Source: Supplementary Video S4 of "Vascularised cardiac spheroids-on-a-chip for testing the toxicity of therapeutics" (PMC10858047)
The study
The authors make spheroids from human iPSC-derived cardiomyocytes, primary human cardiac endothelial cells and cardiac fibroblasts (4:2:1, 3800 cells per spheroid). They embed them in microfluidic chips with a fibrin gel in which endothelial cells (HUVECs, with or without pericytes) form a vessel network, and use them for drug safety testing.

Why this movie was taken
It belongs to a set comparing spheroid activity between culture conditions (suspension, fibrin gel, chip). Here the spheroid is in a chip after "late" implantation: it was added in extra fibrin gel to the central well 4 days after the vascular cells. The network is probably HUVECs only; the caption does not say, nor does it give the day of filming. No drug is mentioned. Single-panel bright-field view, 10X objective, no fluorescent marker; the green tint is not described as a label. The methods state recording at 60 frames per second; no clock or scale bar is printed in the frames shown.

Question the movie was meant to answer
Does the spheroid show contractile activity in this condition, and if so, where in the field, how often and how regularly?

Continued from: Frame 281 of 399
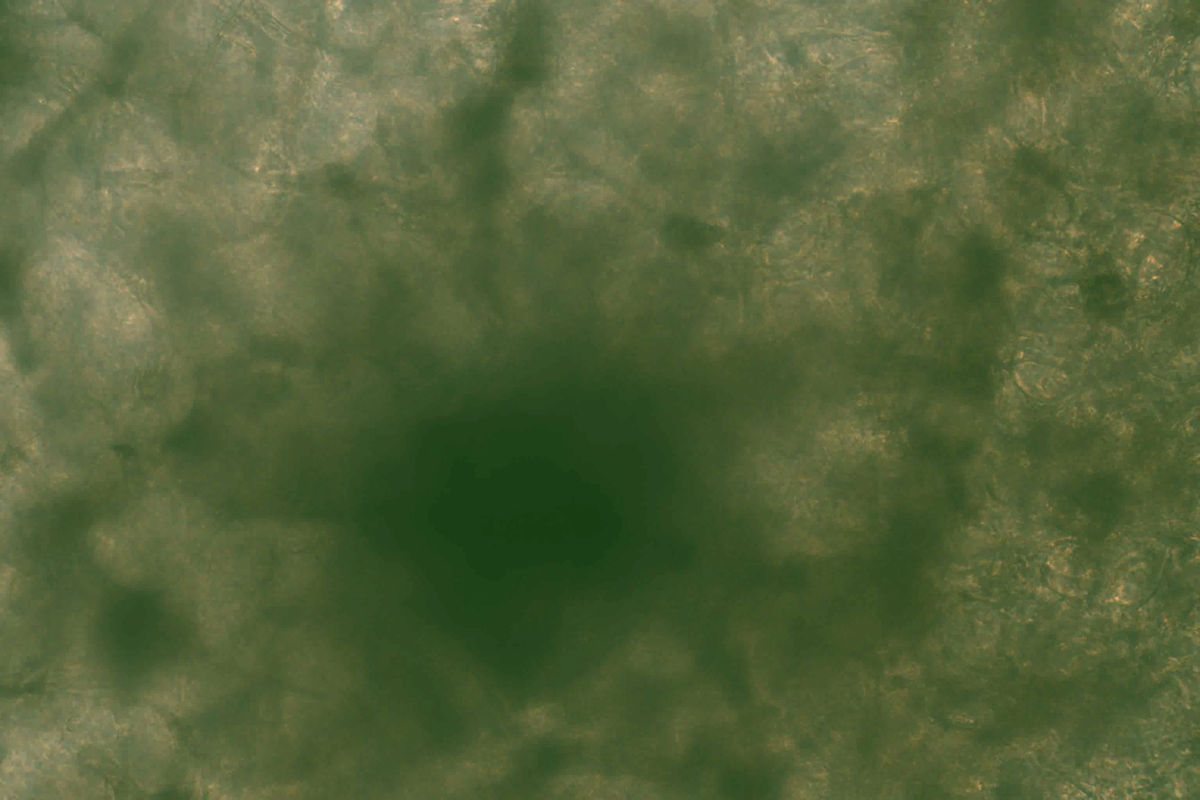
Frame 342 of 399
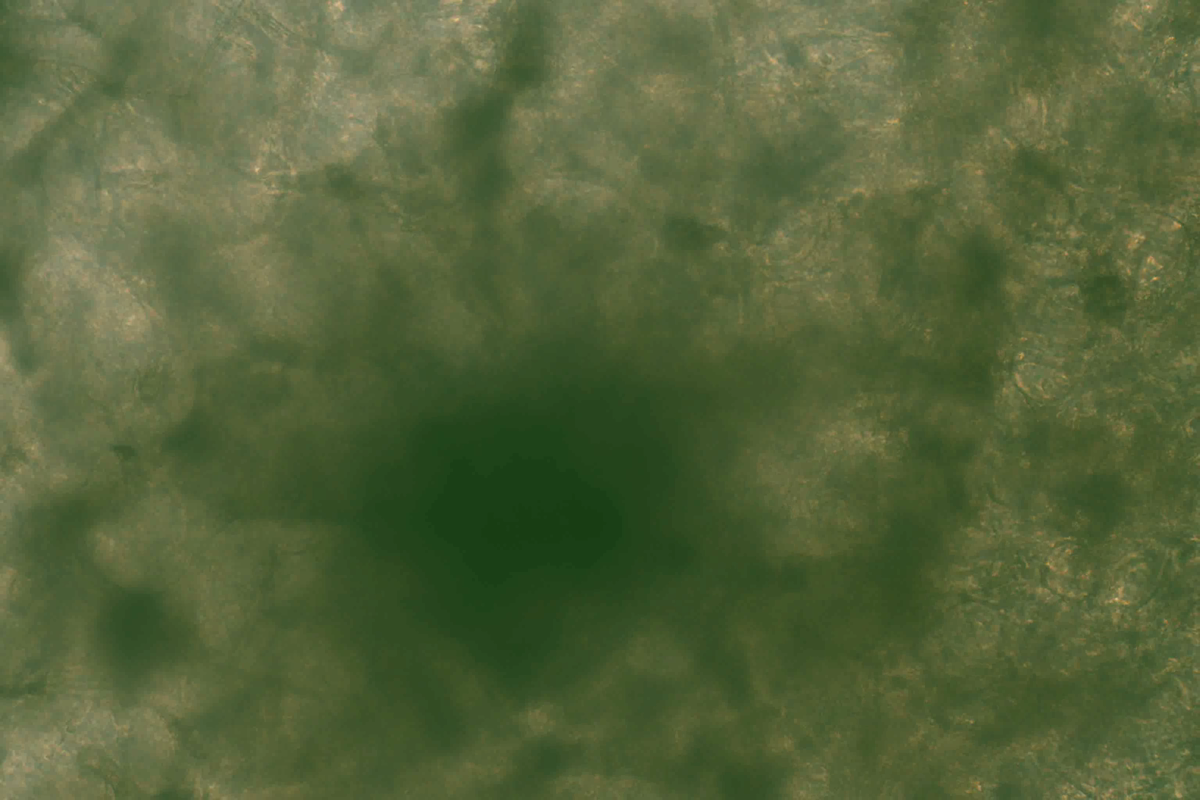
The spheroid contracts seven more times, now about every 8.8 frames, so the slight slowing continues. No beat is missed and the pull on the fibre-rich flank holds at about 1.2–1.35 pixels. In this flank the crossed fibres and rounded outlines move as one sheet toward the core and back. They may be vessel walls or cell borders embedded in the fibrin; either way the beating strains them cyclically. Endothelial cells in general can sense such stretch, but nothing here reports a response.

The twitch still takes about half of the cycle, with a fast pull and a slower release, so the tissue has time to relax fully. The pull has not grown with the longer pause. The whole view continues its slow one-way slide, which carries all flanks alike and so is not compaction around the spheroid. The present frame catches the tissue just past the peak of the seventh beat.

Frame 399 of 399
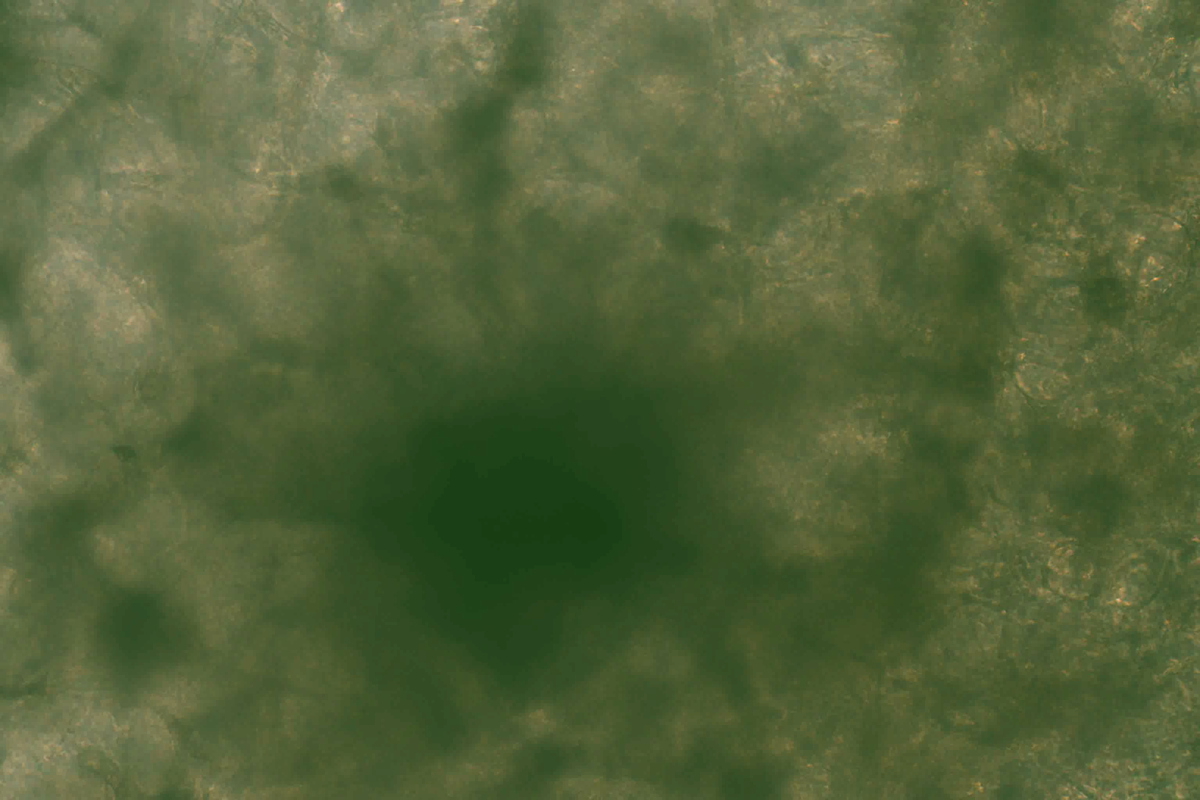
The spheroid beats six more times, about every 8.6 frames, and ends the movie relaxed, a few frames after its last contraction. The pull on the fibre-rich flank remains about 1.0–1.3 pixels, against about 1.2–1.3 in the earliest beats, so there is no clear loss of force.

In all, the tissue has made 48 contractions, each seen both as a tug on the flank and as a brief darkening of the core, with intervals of 7–10 frames and none skipped. The late-implanted cardiomyocytes are therefore alive, excitable and coupled, and their force reaches the surrounding fibrin. The cycle has lengthened from about 7.8 to 8.7 frames, roughly 11%, which is a drift in pace and not an irregular rhythm. The rate in beats per minute stays uncertain: at 60 frames per second it would be over 400, too fast for these cells, so the true frame interval is probably longer and the recording longer than 6.6 s.

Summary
The late-implanted spheroid beats throughout the movie. Its cardiomyocytes contract 48 times in 399 frames, and each contraction draws the fibre-rich gel on one flank toward the core by about 1.2 pixels and lets it recoil. The dense core darkens by about 1% in step, as shortening tissue would if it thickened along the light path, though a focus shift could add to this. The pull rises within one or two frames and releases over about three, so the twitch takes about half the cycle.

The force reaches the fibrin unevenly. The gel below the core is also drawn in, about half as far; the opposite flank hardly moves; and the thick strand on a third side shifts slightly away. The fibrin recoils elastically, with no lasting compaction. The beats are easy to miss because they are small and the sharpest moving fibres lie on one flank: the supplied kymograph samples the quiet side.

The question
Yes, the spheroid contracts. The activity is clearest in the fibre-rich flank and in the core itself. Beats come every 7–10 frames, 8.3 on average with a spread of about 0.6, and none is skipped. That is regular to about the precision the frames allow. The interval lengthens from about 7.8 to 8.7 frames over the movie. Amplitude shows no clear trend.

The rate per minute cannot be read safely. At the stated 60 frames per second it would be about 435 per minute, against 0.33–1.26 Hz in other human iPSC-cardiomyocyte spheroids (PMC12900431), and the four-frame twitch would last under 70 ms, against several hundred milliseconds in single cells (PMC3984432). The frames are therefore probably about 100 ms apart or more, which would put the rhythm near one beat per second or slower; this is an inference. The spheroid in fibrin gel without a chip (Video S3) gives a similar figure, about ten frames per beat.

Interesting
1. The pull is one-sided. The spheroid may be anchored more firmly to that flank, the opposite gel may be stiffer or out of focus, or contractile tissue may extend beyond the core, since the pull does not fade toward the edge of the view. I am sure of the asymmetry, not of its cause. Traction mapping with beads at several depths, together with calcium imaging, would separate these.

2. The beat interval lengthens by about 11% while the pull stays constant. Cooling, pacemaker drift or a changing capture rate could explain it. I am fairly confident of the trend, with low confidence in any cause. Time-stamped frames at controlled temperature would test it.

3. The whole view also slides one way by about 6 pixels, nearly equally on all sides of the core. That uniformity favours stage or sample drift over creep of the gel toward the spheroid. Tracking chip-wall marks alongside beads in the fibrin would confirm it.

4. A thick strand runs toward the core, and rounded outlines lie in the gel, including the flank that is pulled. They could be network vessels reaching the spheroid, cells leaving it, or curled cell borders. Confidence is low. CD31 staining, separate labels for spheroid and network cells, and perfused dextran would show whether beating tissue is stretching open vessels.

